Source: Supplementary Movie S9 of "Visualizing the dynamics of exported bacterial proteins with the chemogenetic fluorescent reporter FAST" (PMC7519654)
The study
The authors fuse FAST, a small protein tag that makes an added dye (fluorogen) fluoresce when it binds, to bacterial surface proteins, and test whether it can be used to follow them in living Escherichia coli and Listeria monocytogenes.

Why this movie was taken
It is the live-imaging test in the Gram-positive species. L. monocytogenes producing InlB-FAST (InlB is a surface protein used to invade host cells) were taken from a stationary-phase culture and placed on a BHI nutrient gel with 20 µM HBR-3,5DM, a fluorogen that crosses membranes. The text describes this experiment in the prfA* background, which raises inlB expression. It is a single overlay panel: TIRF fluorescence (apparently the green), reporting InlB-FAST near the coverslip, on brightfield (apparently the grey) with inverted contrast. Frames are 5 min apart, 74 frames, at 37 °C. No clock or scale bar is visible. The bright green strip at the right edge is not explained.

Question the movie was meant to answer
Where is the InlB-FAST signal on the bacteria, and does its distribution or intensity change over time on fresh medium?

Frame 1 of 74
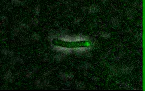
A single *Listeria monocytogenes* rod, just moved from stationary phase to fresh nutrient gel, begins the movie with its InlB-FAST unevenly distributed. One pole carries a compact bright focus, the rest of the rod gives a weak, grainy signal, and the opposite pole is dimmest. No septum can be made out, so it is probably one undivided cell, although two unseparated sisters would be hard to exclude.

InlB is known to leave the cytosol through the Sec pathway and cross the membrane, after which its GW repeats hold it non-covalently in the Gram-positive wall. The strain background is probably LL195, a serotype 4b isolate (PMC3569335), and in another serotype 4b strain the retaining polymer is galactosylated wall teichoic acid rather than lipoteichoic acid (PMC7155027). At the surface InlB can engage the host receptor Met and trigger uptake. If this is the prfA* strain, an always-active PrfA keeps inlB expression high. FAST lights up only when it holds the fluorogen, and because HBR-3,5DM crosses membranes, protein still inside the cell can contribute too.

The polar focus may therefore be InlB accumulated on old, slowly renewed wall, or a pool retained inside the pole; a pole lying closer to the glass would also look brighter in TIRF. The gel around the cell shows no distinct signal above noise. The experiment now asks whether growth dilutes, redistributes or replenishes this pool.

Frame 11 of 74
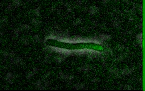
The bacterium has left stationary phase and is elongating: over about 50 minutes it lengthens roughly one and a half times at near-constant width. Growth is slight for the first 10 minutes and then steady, so the lag was short. In *Listeria* the wall is known to grow faster along the cylinder than at the poles (PMC2699634). That fits the InlB-FAST focus riding outward with its pole.

The focus stays compact and bright through the first 15 minutes or so, then dims by about a third and broadens. By now a diffuse zone of InlB-FAST reaches inward from that pole, while the opposite half remains dim. The polar pool is probably dispersing, either as InlB shifts between binding sites in the wall or as a retained internal store loosens. New secretion nearby could add to it, and a pole tilting away from the glass would also fade in TIRF.

The rod now bends gently near its middle, where the brighter half begins. A septum there might be confining the signal, but none is resolved.

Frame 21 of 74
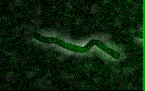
The bacterium is now growing exponentially, lengthening about 1.7-fold along its contour in 50 minutes, which would double it in roughly 65–70 minutes. The body bends gradually, then in the last 10 minutes folds into a zigzag with two sharp kinks while the formerly bright pole stops advancing. Elongation against gel friction is probably buckling it. Such sharp hinges suggest septa between daughters still joined, but no septum or gap is resolved.

InlB-FAST leaves the tip early: the bright zone becomes subpolar, then a patch beside the bend, and finally fades to a weaker, more even signal, strongest just inside the inner kink. The idea that the focus simply rides outward on an inert pole therefore no longer holds. The bright zone stays roughly in place while the tip extends past it, probably because InlB redistributes and new wall is added beside it. The final fade is a different matter: the patch loses about 40% of its brightness in the 10 minutes of buckling, while the cell lengthens only about 12%. Dilution is too slow for that, so the fold probably shifted that part of the cell relative to the glass, or the patch dispersed.

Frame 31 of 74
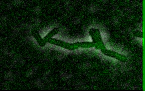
The lineage has become a chain of separate daughters, and the sharp kinks noted earlier now look like division sites. At the dim end, a new hinge forms within about 10 minutes. One rod's tip then projects past its junction with the main chain, leaving a free pole, which a single bent cell could not produce. At the other fold, the angle closes steadily until two arms lie side by side with a notch between their ends, probably two new poles; the outer arm gains a further kink along its length, probably another division site.

Septal wall is known to be cut by hydrolases such as p60 and MurA in *Listeria*. Uneven cutting would leave a hinge, and continued elongation, about 1.5-fold here, would fold the daughters against each other.

InlB-FAST stays weak and fairly even for the first 40 minutes or so. The patch inside the inner kink persists at first, then fades, and no bright focus appears at the new poles. Signal per unit of cell settles to a low plateau while the lineage enlarges, so supply probably just keeps pace with growth. In the last 5–10 minutes the single-width rod at the founder's formerly bright end starts to brighten, which overlap cannot explain; new InlB or closer contact with the glass could. The mild brightening where the arms meet may simply be two cells pressed together.

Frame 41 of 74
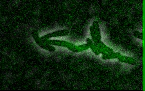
The daughters keep growing and slide past one another, turning the chain into a small, branched microcolony. At the dim end, two rods lengthen by roughly half, probably a little slower than the founder did. One swings toward the main chain while the other pushes its free pole farther past the junction. At the other fold, the paired arms become staggered and a slit briefly opens between them, confirming two cells. A hinge beside them sharpens within 10–15 minutes and later shows a projecting pole, as cells pack side by side along the chain. Elongation against gel friction probably drives this sliding once the septal wall is cut.

InlB-FAST becomes moderately stronger in this cluster, in the middle of the chain and in the neighbouring single-width rod, while the dim-end cells stay weak. The lineage's summed signal roughly doubles while the area it covers grows about 1.4- to 1.5-fold, so supply now outpaces dilution overall. Renewed secretion could explain the rise, and unequal inheritance the contrast, but closer glass contact or overlap could contribute. No stable polar focus returns.

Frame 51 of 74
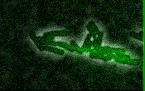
The daughters keep growing and dividing, and the cluster on one side of the junction packs into a flat raft of roughly parallel rods. The neighbouring kinked rod straightens within about 25 minutes, then a pole juts out where it meets another cell, probably a fresh division hinge. The upright arm becomes a folded group with small gaps between its cells, while a slit opens beside the dim-end rods. Continued elongation probably drives both the alignment and the buckling as septa are cut.

InlB-FAST rises clearly across the raft, mostly in the first 35–40 minutes, whereas the upright arm and dim end stay weak. The upright cells are also crowded yet dim, and gaps suggest the raft is mostly one layer, so overlap alone now explains the contrast poorly. An inherited pool would only dilute, so renewed synthesis and secretion in some cells is plausible; closer contact with the glass remains an alternative. Tiny bright points in the raft probably mark gaps between cells, not InlB foci.

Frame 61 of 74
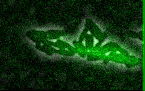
The microcolony keeps growing, and its daughters change from branching chains into a packed, strained sheet. At the dim end, rods narrow the broad wedge between them to a slit, while the neighbouring slit first widens for about 40 minutes and then partly closes in the last 10, so long gaps still separate these cells. The upright arm fans out at its base as gaps widen between its rods. In the last 10 minutes a neighbouring short rod closes against the arm, turning the notch into an enclosed gap. In the raft, an outer rod bows away from its neighbours and a short pole protrudes from the opposite edge, probably because elongating cells are held by gel friction and contact. The raft's bright points enlarge into angular openings, supporting the earlier reading as gaps rather than InlB foci.

InlB-FAST is no longer even across the raft: it intensifies along the core, while the bowed rod and a cell on the opposite edge are clearly dimmer. The dim end brightens only slightly. Cell-to-cell differences in InlB production or inheritance fit this, but crowding could also press core cells toward the glass or stack them, so overlap becomes more plausible again. No stable polar focus appears.

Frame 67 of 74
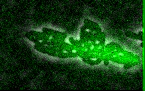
The microcolony is consolidating from a branched cluster into a nearly continuous sheet, with growth filling its interior more than extending its ends. Rods close the long slits at the dim end within about 20 minutes. The upright arm broadens from a fan into a rounded block, and its wide basal gaps shrink to small openings as cells squeeze in. On the opposite edge, a rod bows outward and a gap opens behind it in the last 5–10 minutes, probably because interior growth pushes on a cell held at its ends by its neighbours.

InlB-FAST spreads beyond the raft core into the arm's base, the adjoining part of the dim end and much of the outer rod that was dim earlier. The arm's tip and the newly bowed rod stay dim. This centre-to-edge gradient crosses several branches, so unequal inheritance alone explains it poorly. Renewed secretion in crowded cells is possible, but pressing against the glass or stacking would produce the same pattern; the persistent gaps argue against complete overlap. No polar focus returns.

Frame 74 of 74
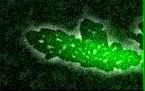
The microcolony ends as an almost continuous sheet that grows mainly by widening, while its dim-end tip and upright arm barely advance. The rods close the notch beside the arm within 5–10 minutes, then the gap behind the bowed rod and the indentations along that edge between 10 and 20 minutes. Elongating, dividing cells are probably pushed into the free space. The sheet's outline enlarges by about a quarter in 35 minutes, a pace that would double it in nearly two hours. Since the founder doubled in little over an hour, the cells have either slowed or begun to press tightly or climb over one another. A short pole juts from the dim end's outer edge, and many small, often slit-like gaps now mark cell borders in the core, so the sheet is not uniformly stacked.

InlB-FAST spreads along the once-dim bowed edge and only slightly farther into the dim end; the tips stay weak. The bowed edge brightens within about 10–15 minutes, as its gap closes, although a thinner dim rim remains. That is fast for new synthesis and favours packing, glass contact or partial overlap there. The raft brightens for about 15 minutes more and then levels off, which still allows renewed InlB production earlier on. The starting polar focus never returns, so it was probably a stationary-phase legacy.

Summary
*Listeria* is known to secrete InlB through Sec and hold it non-covalently in the wall, in serotype 4b strains through galactosylated wall teichoic acid (PMC7155027). The InlB-FAST level should therefore reflect synthesis, export, release and dilution by growth. At 0 min, a stationary-phase rod carries a compact polar focus. It leaves lag within about 10 minutes, and the focus dims and broadens after about 15 minutes.

By 100 min the lineage is growing with a doubling time of roughly 65–70 minutes, its signal is weak and fairly even, and it has kinked. By 150 min those kinks behave as division sites: daughters fold at hinges, then slide past one another, probably because elongation works against gel friction after uneven septal cutting. Signal per unit of cell stays low until about 145 min. From about 150 min InlB-FAST rises, first in the single-width end rod and the central cluster, then strongly in the raft from 200 min and along its core by 300 min. By 365 min the rods have filled most gaps and formed a nearly continuous sheet, bright in the core and raft, and dim at the dim end and the arm's tip. The sheet spreads more slowly in the last hour, with its outline doubling in nearly two hours.

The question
The movie answers this partly. The distribution changes clearly: InlB-FAST begins as a polar focus (frame 1), spreads inward (frame 11), becomes weak and nearly even (frames 21–29), and never re-forms a stable focus. Intensity falls at the original pole, then rises unevenly among descendants (frames 30–74). Between 100 and 365 min the lineage's summed signal grows about 20-fold while its area grows about eightfold, which an inherited pool alone is unlikely to supply, so some new InlB-FAST was probably made.

The movie does not show whether the late rise is more InlB per cell. Glass contact and overlap also affect the signal, the bowed edge brightened within about 10–15 minutes as its gap closed, and the slowing spread would fit cells beginning to stack. Nor can it separate surface protein from internal protein, because the fluorogen crosses membranes. It follows one founder, without a FAST-free control.

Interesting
First, the brightest raft lies on the side of the founder's bright half, while the dim end and a neighbouring lineage partly in view stayed dim. Yet the upright arm grew from a hinge inside that same half, and its tip stayed dim, so inheritance cannot be the whole cause. The background is only mildly brighter toward the raft, far less than the roughly sixfold contrast, so uneven illumination does not explain it either. Differences in InlB production or in contact with the glass remain. Confidence is low; follow many founders with a constitutive reporter for ratios.

Second, signal rose from the core outward across several branches. Crowding might induce secretion or simply press cells toward the glass. I am confident of the pattern, but not of its cause. Compare confocal stacks, a cytosolic marker and single-layer microchannels, and add a non-permeant fluorogen to isolate surface InlB.

Third, the early bright zone became subpolar as the tip extended past it. This could mean InlB redistributes along the wall, an internal store disperses, or new wall appears near the pole. In the study's *E. coli* intimin-FAST movies, compact foci multiply after about 200 min with the permeant HBR-3,5DM but stay rare with HBRAA-3E, known as a non-permeant fluorogen. That makes an internal store a serious possibility for the *Listeria* focus too, though the species and protein differ. Confidence is moderate for the displacement and low for its mechanism. Pulse-label new wall with fluorescent D-amino acids alongside InlB-FAST, and bleach the focus to measure exchange.

